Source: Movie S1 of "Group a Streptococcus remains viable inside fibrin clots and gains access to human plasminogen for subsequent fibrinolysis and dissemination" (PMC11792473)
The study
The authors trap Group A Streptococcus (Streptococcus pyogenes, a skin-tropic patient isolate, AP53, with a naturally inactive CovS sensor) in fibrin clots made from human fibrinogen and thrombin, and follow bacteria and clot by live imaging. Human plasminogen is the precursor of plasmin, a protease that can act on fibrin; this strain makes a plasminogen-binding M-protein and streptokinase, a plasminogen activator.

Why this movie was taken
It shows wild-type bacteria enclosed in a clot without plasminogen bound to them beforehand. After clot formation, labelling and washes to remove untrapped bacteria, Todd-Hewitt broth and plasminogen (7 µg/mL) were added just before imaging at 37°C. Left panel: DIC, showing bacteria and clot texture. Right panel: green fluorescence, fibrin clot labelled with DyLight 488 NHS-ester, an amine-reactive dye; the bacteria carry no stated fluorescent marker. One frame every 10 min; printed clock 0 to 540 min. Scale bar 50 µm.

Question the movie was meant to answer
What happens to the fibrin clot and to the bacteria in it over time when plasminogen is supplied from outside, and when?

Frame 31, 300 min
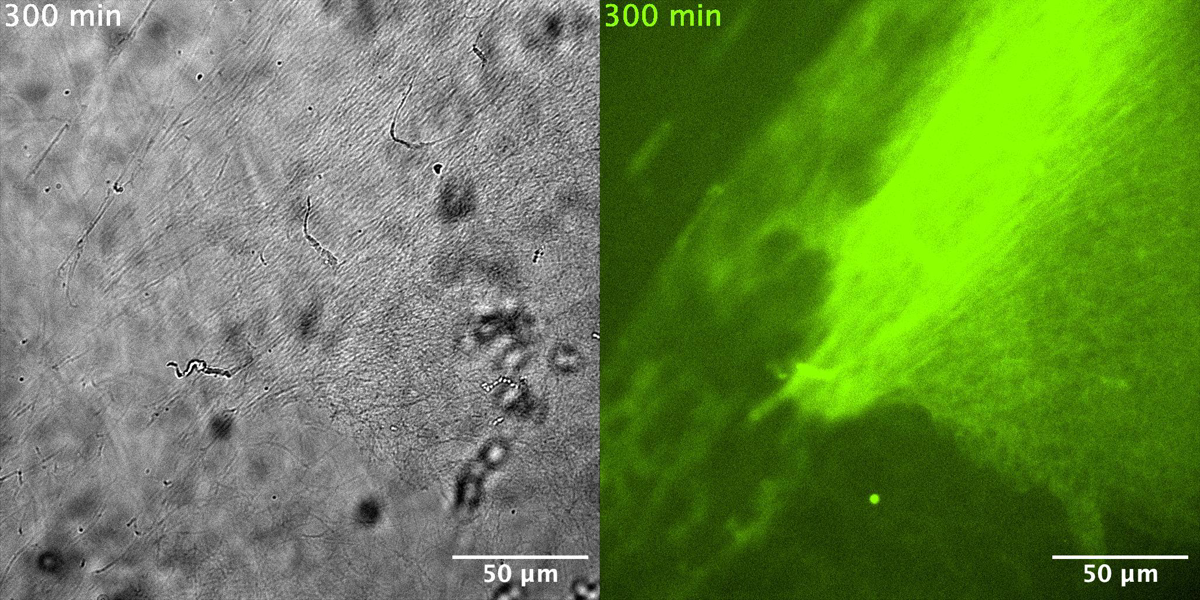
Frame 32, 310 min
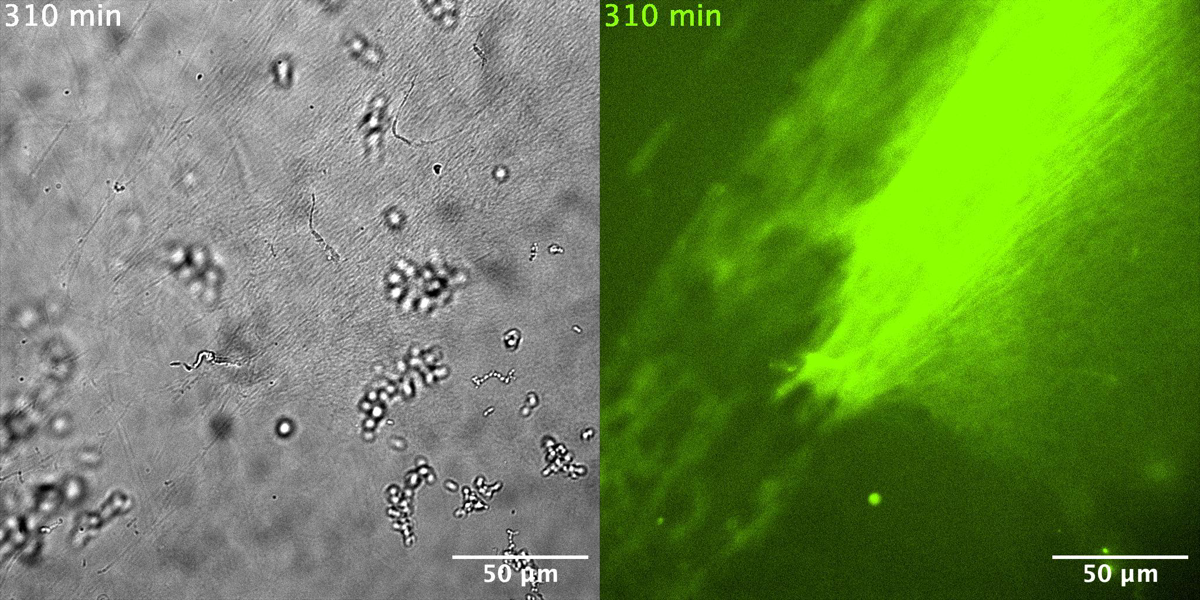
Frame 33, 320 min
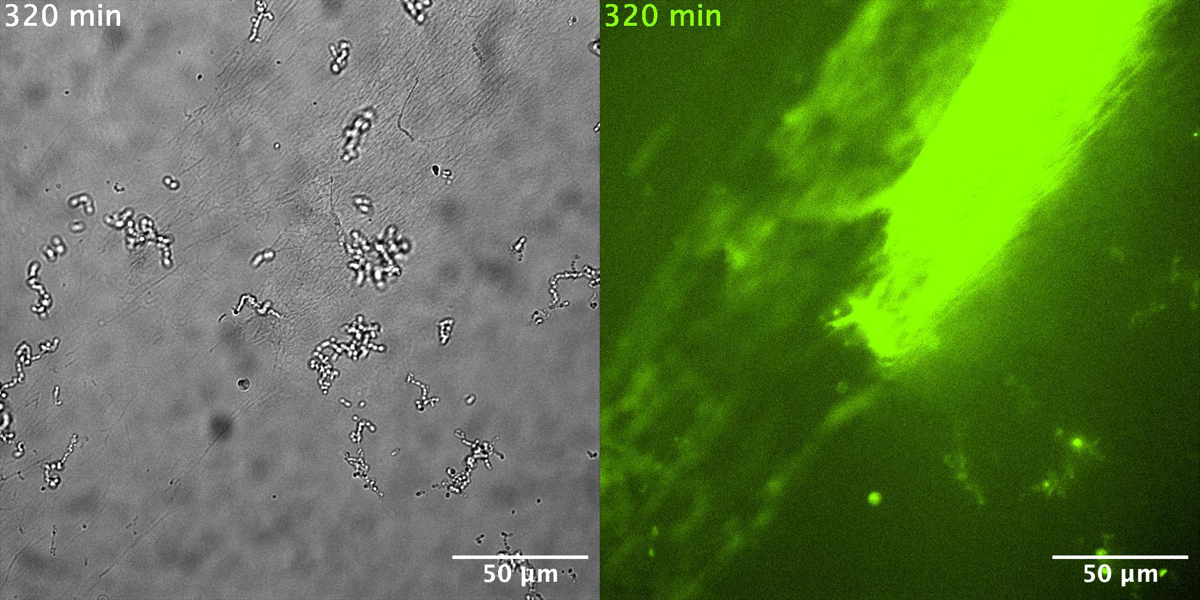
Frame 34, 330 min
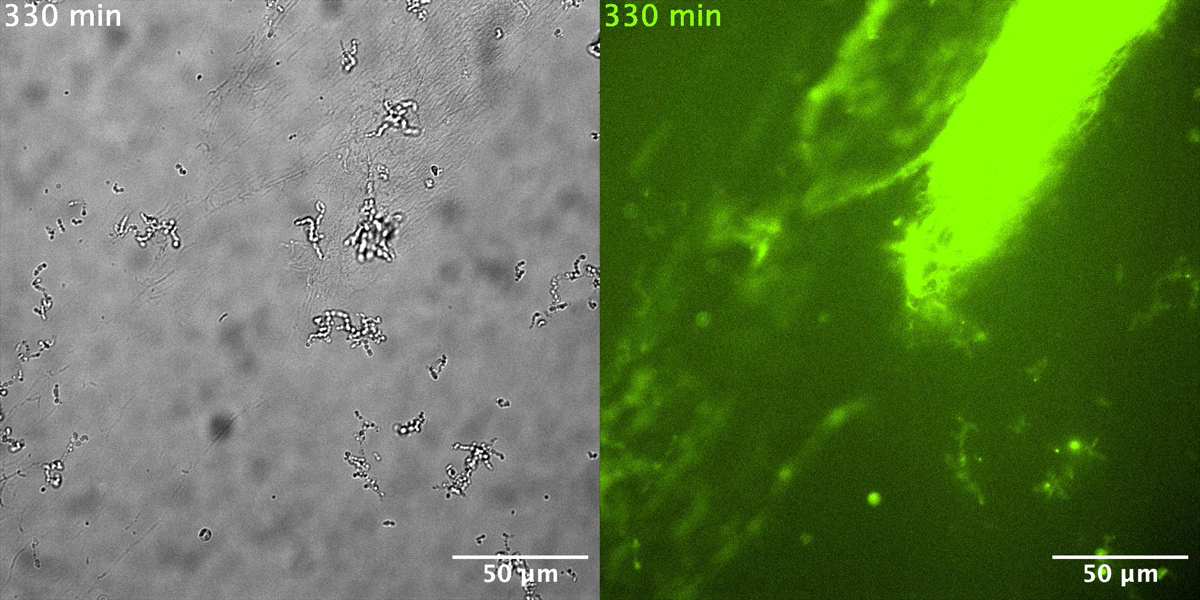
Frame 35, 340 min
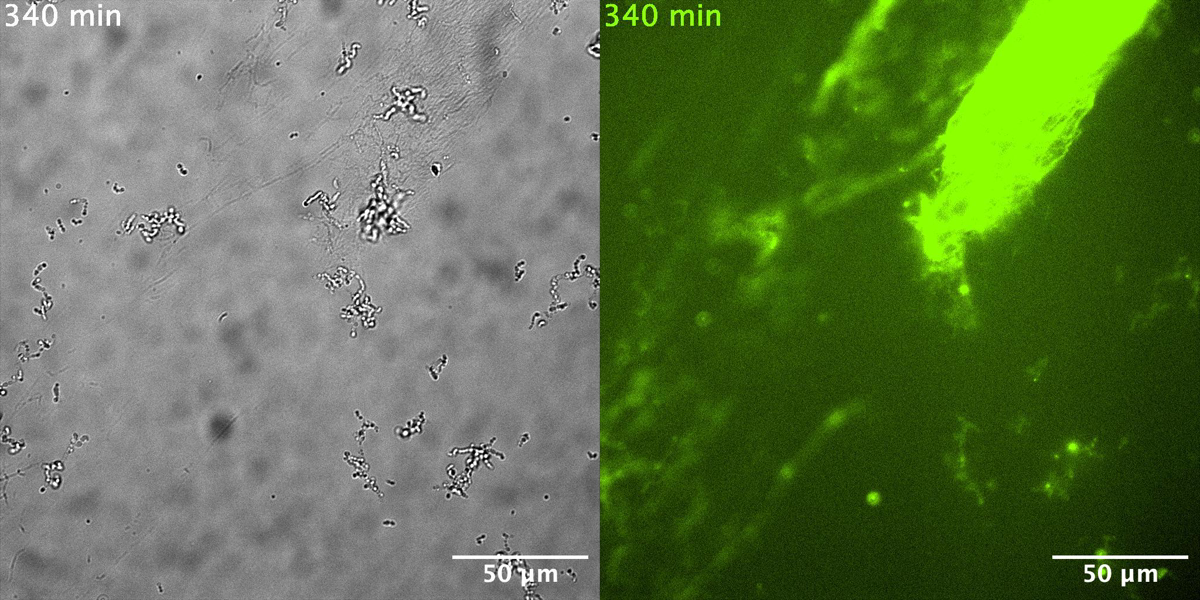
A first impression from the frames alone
Partly lysed fibrin band snaps back along its fibre direction and hauls non-motile streptococci tens of micrometres. The band's tip withdraws about 20-25 µm per 10 min interval at 320 and 330 min, then slows, while nearby cocci travel with it and a particle and more distant clusters stay put. Known work reports that fibrin fibres form under strain, so losing anchorage could release stored tension. The likely novelty is biological: lysis may relocate and gather bacteria by elastic recoil instead of simply releasing them. Ten-minute sampling cannot show whether each retraction was one snap or a continuous creep. Tension is inferred.

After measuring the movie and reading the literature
Dissolving fibrin retracts and gathers trapped bacteria
In both dish movies of a dissolving clot, fibrin retracted sideways while it dissolved and carried attached streptococci with it; in one strip the outermost chain travelled about 75 µm and ended up beside other bacteria on the surviving stub.

Stored tension, the core of the first reader's explanation, could not be tested: it needs cutting a strip without plasmin, or bead tracking at seconds per frame. What can be checked is the movement, and it is real.

Between 300 and 340 min one aligned strip of fibrin withdraws toward the upper right with streptococci attached. Its bright tip retreats about 17, 25 and 31 µm in successive intervals, then almost stops, though the strip is clipped at full brightness. By eye in DIC, the chain at the tip travels about 27, 34 and 10 µm, some 76 µm in all, along the direction the fibres already had. Three of four candidate glass marks stay within 2 px meanwhile; the fourth shifts about 7 px and may belong to the clot.

Movement is graded. By 320 min the four chains in the strip, from the tip inward, have moved about 32, 12, 4.5 and under 0.5 µm (first two by eye; others tracked). Shortening of an anchored strip predicts this; drift, flow or a tow from outside does not. The innermost chain could be stuck to glass, and this is one strip.

Retraction with bacteria occurs in 2 of 2 dish movies with lysis. In S2 the clot edge moves about 35 µm and an inclusion about 22 µm between 150 and 240 min, with a glass dot still, while scattered cocci become a thick mass. It is absent in 2 of 2 fields without lysis: no plasminogen, and streptokinase mutant from 420 to 600 min. This links retraction to lysis, not to tension specifically.

Several measurements went the other way. Motion begins before the large steps and S2 creeps at 3-5 µm per interval, so 'snaps' is not shown. An upper clump in S2, as far left as the edge, moves only about 15 µm, so S2 lacks a simple gradient. One of four landed clusters in S1 moves about 3.7 µm. Many clusters were still falling into focus, some converging on the strip, so vertical collapse accompanies the event and probably explains part of the brightening.

The paper prints the strip at 300 and the stub at 360 min in Fig 1A but, in the parts I read, describes only dissolution and dissemination; Methods and Discussion were not read in full. Recoil and collapse of plasmin-cut fibres are known (PMC10081780). What remains new is a bacterial clot gathering its bacteria as it retracts, in two fields: an unremarked case of a known process.

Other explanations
1. Stage or camera drift: excluded for 280-340 min by 3 of 4 glass marks. <0.01.
2. Medium flow: 3 of 4 landed clusters stay, tip chain follows the fibre axis, neighbouring clusters converge from another direction. About 0.06 as main cause; could help move unlanded clusters.
3. Tip dissolving without movement: explains part of the bright edge's retreat, not the moving chains. <0.03.
4. Towing by clot outside the field: predicts at least equal movement inward; in S1 inner objects move least. About 0.08, since the innermost chain may be glass-bound; poorly excluded in S2.
5. Collapse of overlying clot under gravity: clusters fall into focus at 300-330 min and the band brightens from 260 min, so it accompanies the event. It does not by itself predict a pull along fibres. About 0.12 as main cause.
6. Growth or motility: streptococci are non-motile (established knowledge). <0.01.
7. Preparation stretch (washing or tearing) as the source of tension: compatible with recoil, but would weaken its biological meaning. Not testable here; about 0.4.

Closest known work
Nearest, PMC10081780 (opened): plasmin-cleaved fibrin fibres 'recoil and collapse'; fibres carry inherent tension after polymerising; neighbouring fibres bundle, and earlier work is cited that bundling helps clear the network. Same: lysis, recoil, collapse toward an attachment, with movies. Differs: single suspended fibres, plasmin added directly, no bacteria. What is left as new: in 2 fields, a bacterial clot retracting while it lyses and gathering its bacteria.
PMC5467299 (opened): review; fibrin forms under tension and loses it on lysis. No bacteria in the passages seen.
PMC8230121 (opened by passages): same group and strain, rapid clot dissolution with plasminogen; its 'retraction' is of keratinocyte wound edges. Its supplementary videos, not opened, could contain the same effect.
PMC10830469 (word search only): no passage found on tension, recoil, retraction or collapse.
Listings only: PMC4340865, PMC6120194 and PMC4161043.
No hit in seven searches described lysis recoil relocating bacteria; openings only, so this is a limited negative.

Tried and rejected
Green-dot tracking drifted onto noise. Automatic tracking of the tip chain failed after 300 min as it deforms (score 0.35 at 310); later positions are by eye. The threshold tip before 300 min reflects brightening, not movement. A band dot at (316,178) was lost after 310 min. Tile matching in S1 across 310-330 min was not relied on. S2's dangling-chain track had low scores; S2's green channel is saturated and its frame 1 is a different image. S4's 95th percentile (2 µm, maximum 13) is put down to textureless dark tiles, because the DIC of the same field (S3) gives 0.34 µm; this is an inference. S7 loses fluorescence between 890 and 990 min, too coarse to judge. The final strain calculation was refused for lack of calls.

